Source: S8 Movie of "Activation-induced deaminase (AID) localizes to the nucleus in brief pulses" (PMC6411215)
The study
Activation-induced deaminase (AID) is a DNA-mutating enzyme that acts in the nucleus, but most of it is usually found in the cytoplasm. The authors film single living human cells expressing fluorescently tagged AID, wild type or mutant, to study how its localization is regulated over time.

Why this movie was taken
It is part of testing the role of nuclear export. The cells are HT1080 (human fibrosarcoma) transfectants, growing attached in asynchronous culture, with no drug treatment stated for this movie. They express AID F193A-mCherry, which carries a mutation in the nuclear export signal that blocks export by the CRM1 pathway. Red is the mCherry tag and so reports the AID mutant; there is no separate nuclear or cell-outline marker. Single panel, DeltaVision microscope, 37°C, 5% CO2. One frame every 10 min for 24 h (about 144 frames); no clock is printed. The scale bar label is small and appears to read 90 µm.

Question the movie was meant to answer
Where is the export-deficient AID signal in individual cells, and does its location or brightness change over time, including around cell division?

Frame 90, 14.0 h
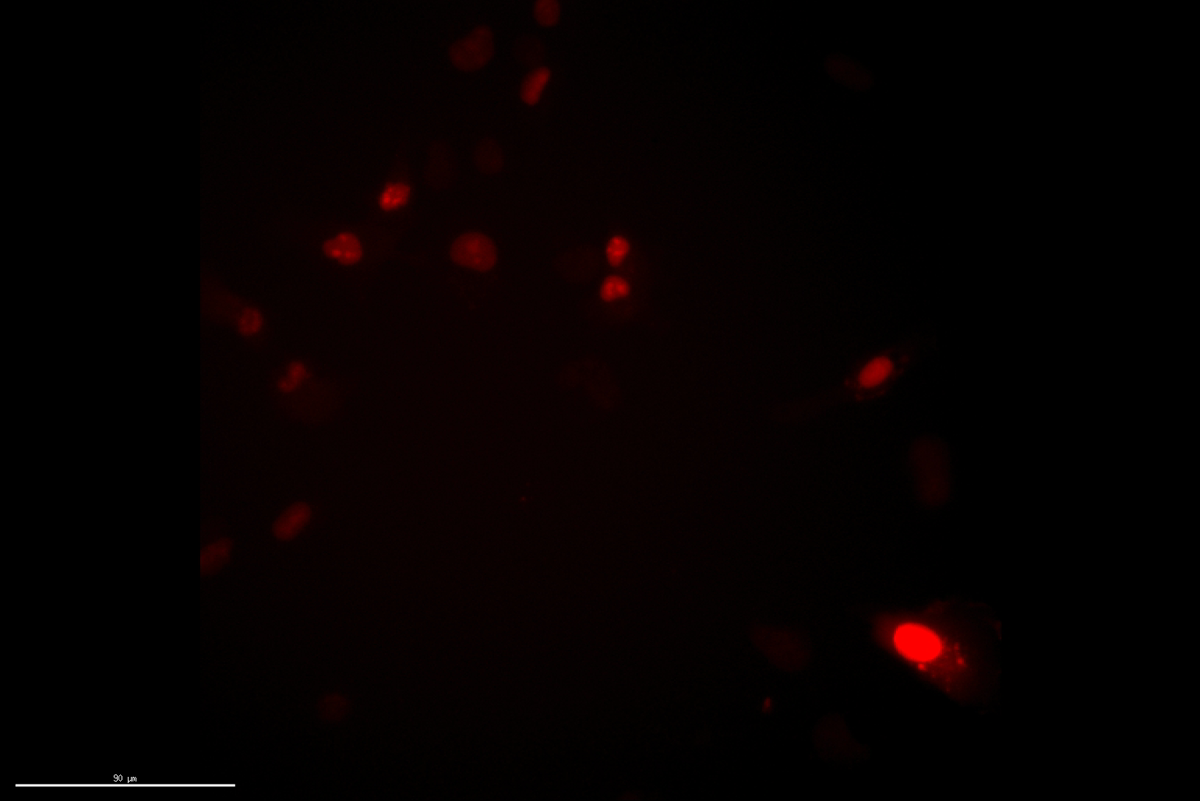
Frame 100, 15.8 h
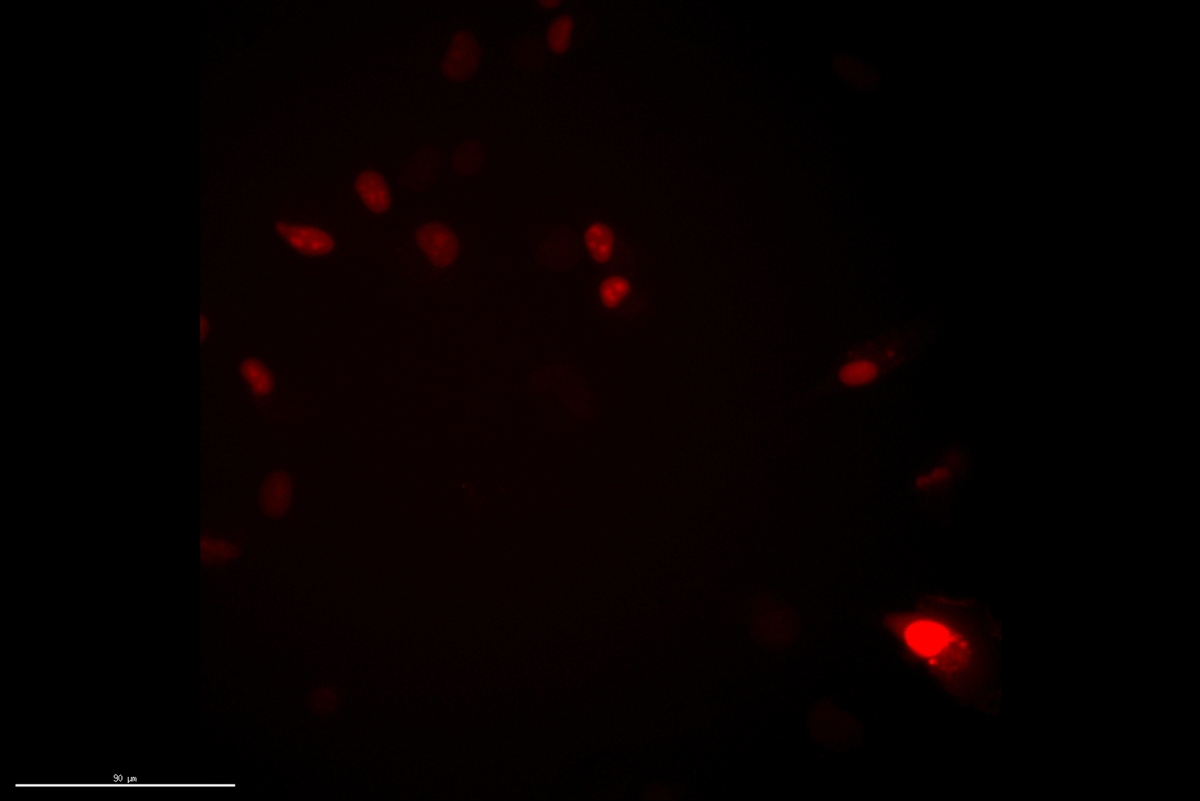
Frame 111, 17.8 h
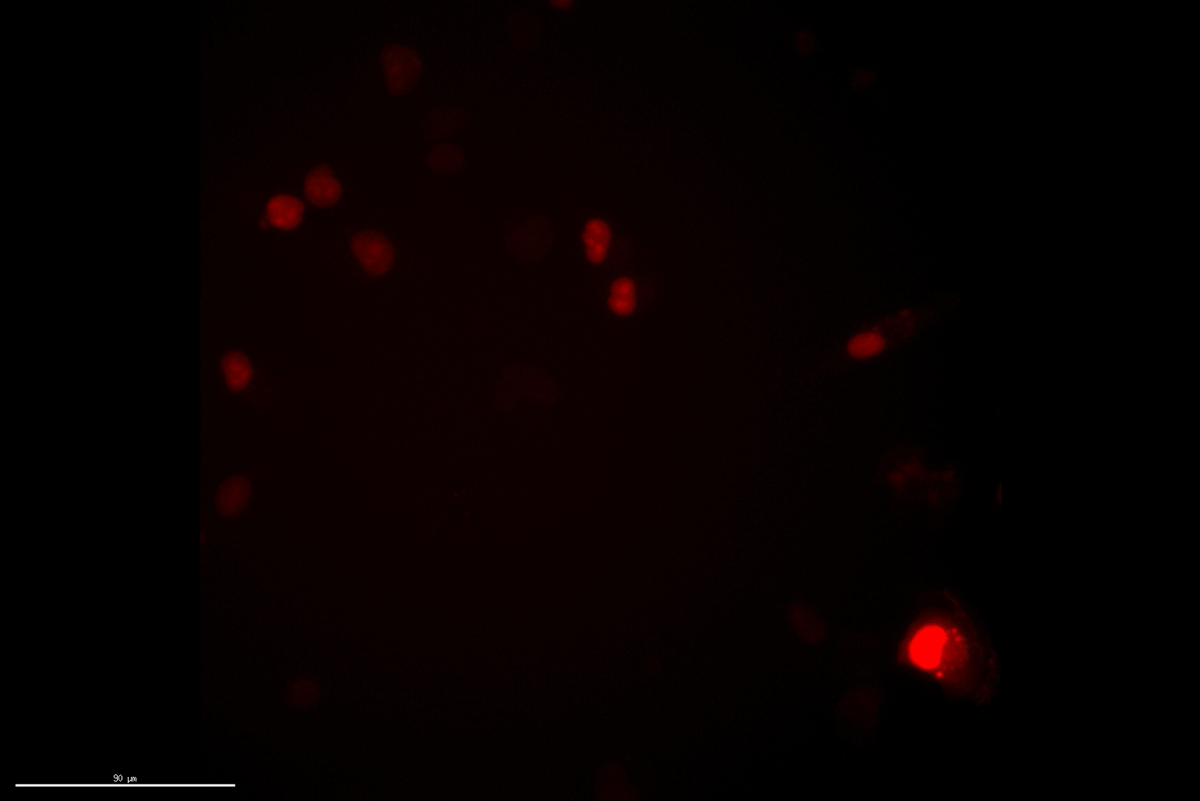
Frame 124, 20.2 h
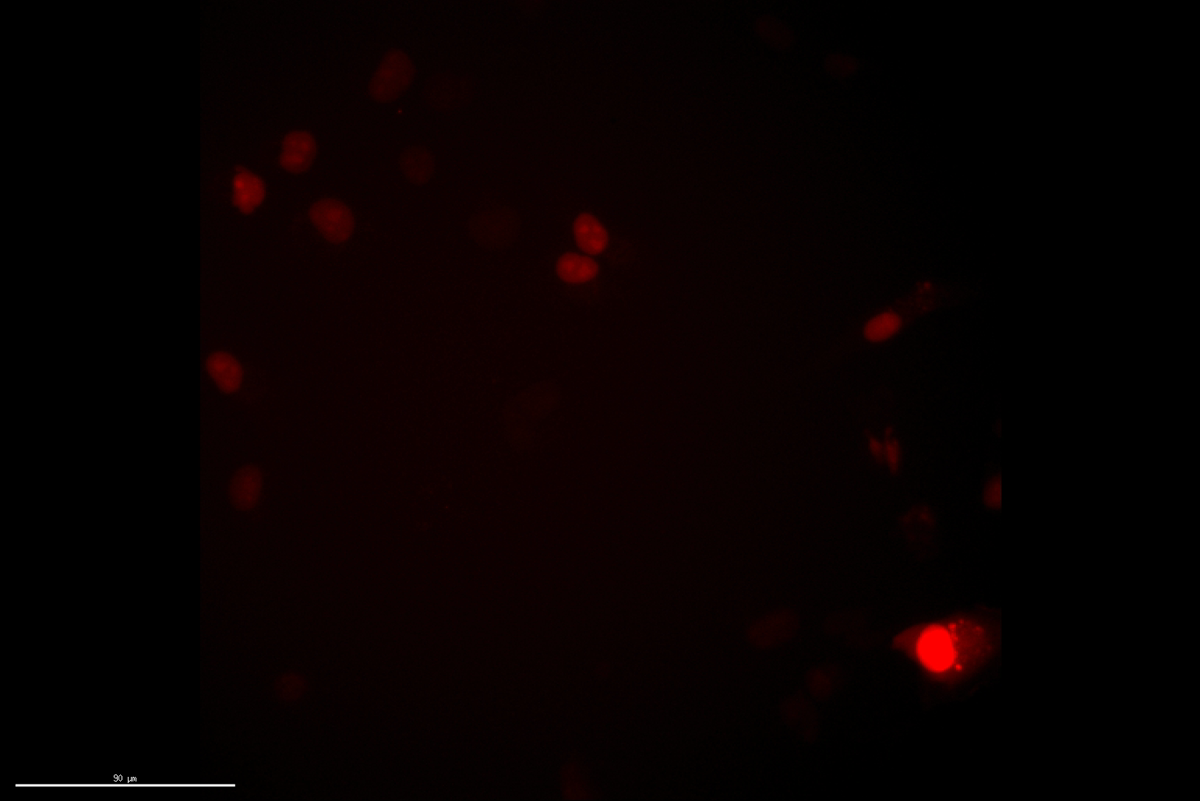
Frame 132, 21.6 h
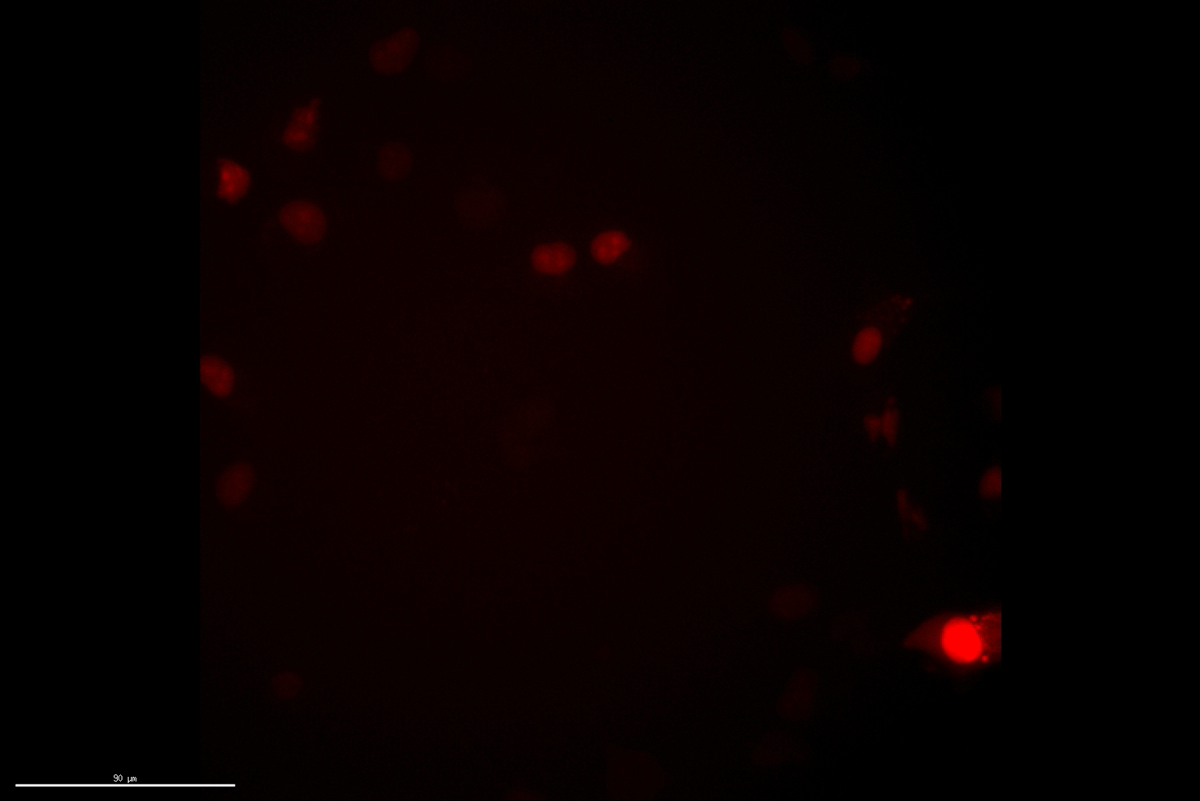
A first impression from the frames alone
Both sisters from a clefted nucleus leak and recover AID, about seven hours apart. Seen: the outer daughter's nucleus becomes pointed, dims while AID fills its cytoplasm at 14.5 h, and refills by 14.9 h. Its sister loses about a third of its peak signal into a halo at 21.3 h, mostly recovers by 21.6 h and gains a point. Neither cell rounds or divides and neighbours stay sharp. Inference: transient envelope rupture and resealing. Both cases in one lineage, whose mother was clefted, raise the possibility of inherited nuclear fragility such as low lamin or aneuploidy. F193A should report re-import without CRM1 export confounding it.

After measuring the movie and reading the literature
Two sister nuclei briefly leak, then refill
In one pair of sister cancer cells, each nucleus once suddenly spilled over a third of a nucleus-held protein into the cell body and regained it within about 20 to 60 minutes, most likely through a tear in the nuclear membrane that resealed; whether sisters share this weakness by inheritance is untested.

Two limits come first. Nothing in these movies marks an envelope tear, and the paper does not say how many sister pairs were followed. Rupture is therefore inferred, and inheritance is untested.

Export-deficient AID normally sits in the nucleus, so it works like a dye reporting the nuclear barrier. In one family in S8, both daughters lose part of it and get it back. The first had divided six frames earlier and already concentrated AID; between frames 92 and 93 its nucleus lost 39% while its cytoplasm filled, and two frames later it was back to 99%. Its sister lost 37% between frames 129 and 130, took about 50 minutes to regain 95%, grew a beak and dipped again at frame 138. Neighbours were steady and edges stayed sharp.

The protein moved. All of the sister's loss and 74% of the first cell's is found in the surrounding cell. An unrelated budded cell leaked twice with its halo on the bud side, but there only 44% and 31% was found. Faint cytoplasm may fall below the display's black level, but that is untested.

The best evidence for a barrier failure is one measured cell in S10: mCherry leaves the nucleus in the same frame that AID-GFP floods in, and both are re-sorted. S9 shows another leak by eye. HT1080 cells with a neutral nuclear reporter show the same signature, identified as rupture (PMC8657813). I put rupture at about 85% for these events; a pore-wide leak is the main rival.

The events themselves are published. The first is Fig 4C cell 1, and one row of Fig 4A matches both sisters' times. The authors call them attenuation and leave the mechanism open. What is left as new is the rupture reading of them.

Inheritance is weak. In Fig 4A both daughters leak in 6 of 27 lineages, roughly 4 of 28 for H56A, and 2 of 19 for wild type. S1 Table confirms 42 timelines and 32 divisions but gives no number of pairs; with 50 pairs, 6 is what chance gives. The clefted mother never leaked in 82 tracked frames, and an unrelated cell in the field did. Chance or shared conditions explain the pairing at least as well.

A decisive test would add a neutral NLS reporter and BAF beside AID and follow every sister pair.

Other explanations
1. Tilt or defocus (about 2%): edges as sharp, neighbours steady, cytoplasm gains signal.
2. Nuclear proteolysis then resynthesis (about 4%). Against: inner loss fully found in the cytoplasm, refill within 20 min in the outer and budded cells. For: 26% of outer loss and 56-69% of budded-cell loss were not found; thin cytoplasm at the display's black level may hide it (inference, untested).
3. Regulated CRM1-independent export, or a pore-wide loss of transport or selectivity without a tear (about 8%). Simple export does not explain AID-GFP entering at once; a pore-wide leak would and needs a rupture marker to exclude.
4. Late completion of post-mitotic sealing, outer sister only: it leaks 6 frames after cytokinesis, but had already concentrated AID at frames 90-92.
5. For the pairing: chance, shared surroundings, time since division or brightness. Not excluded and, given the mother's 0 leaks, favoured over inheritance.

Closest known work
Nearest opened: PMC8657813. HT1080 cells with mCherry-NLS show abrupt nuclear loss, cytoplasmic gain and re-accumulation, defined as nuclear-envelope rupture, with BAF and BROX at herniations. Same line and signature. Differs: neutral reporter, reversine used to raise frequency in unconfined cells, no AID, no sister analysis in passages read.
PMC6411215 (source, opened): same events, called attenuation, no rupture in the searched text.
PMC8750110 (opened, word search only): review citing Vargas 2012 and De Vos 2011; originals not opened.
PMC8928808 and PMC12933115 (abstracts only): curvature favours rupture; fragility in metastatic cells.
Left as new: only the suggestion that these AID attenuation events are ruptures, and an unproved sister excess. No paper stating either was found; titles and abstracts only.

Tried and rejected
First tracker merged the sisters at frames 107-110 and enlarged the frame-93 mask; replaced by half-maximum masks. Two-movie dip detector gave no output; rerun on S8 it finds both events but also a division and unverified dips, so no leak rate is claimed. S9 quantification failed because masks merged neighbours. P=0.001 from the 8.6% per-cell rate was set aside: its denominator mixes mothers, daughters and short tracks. The mother was tested for leaks and came out negative, lowering the inheritance claim from 25% to 15%. The light budget was extended to the budded cell and did not close, lowering rupture from 90% to 85%. Extension to all AID pulses was withdrawn: wild-type movies were not opened.

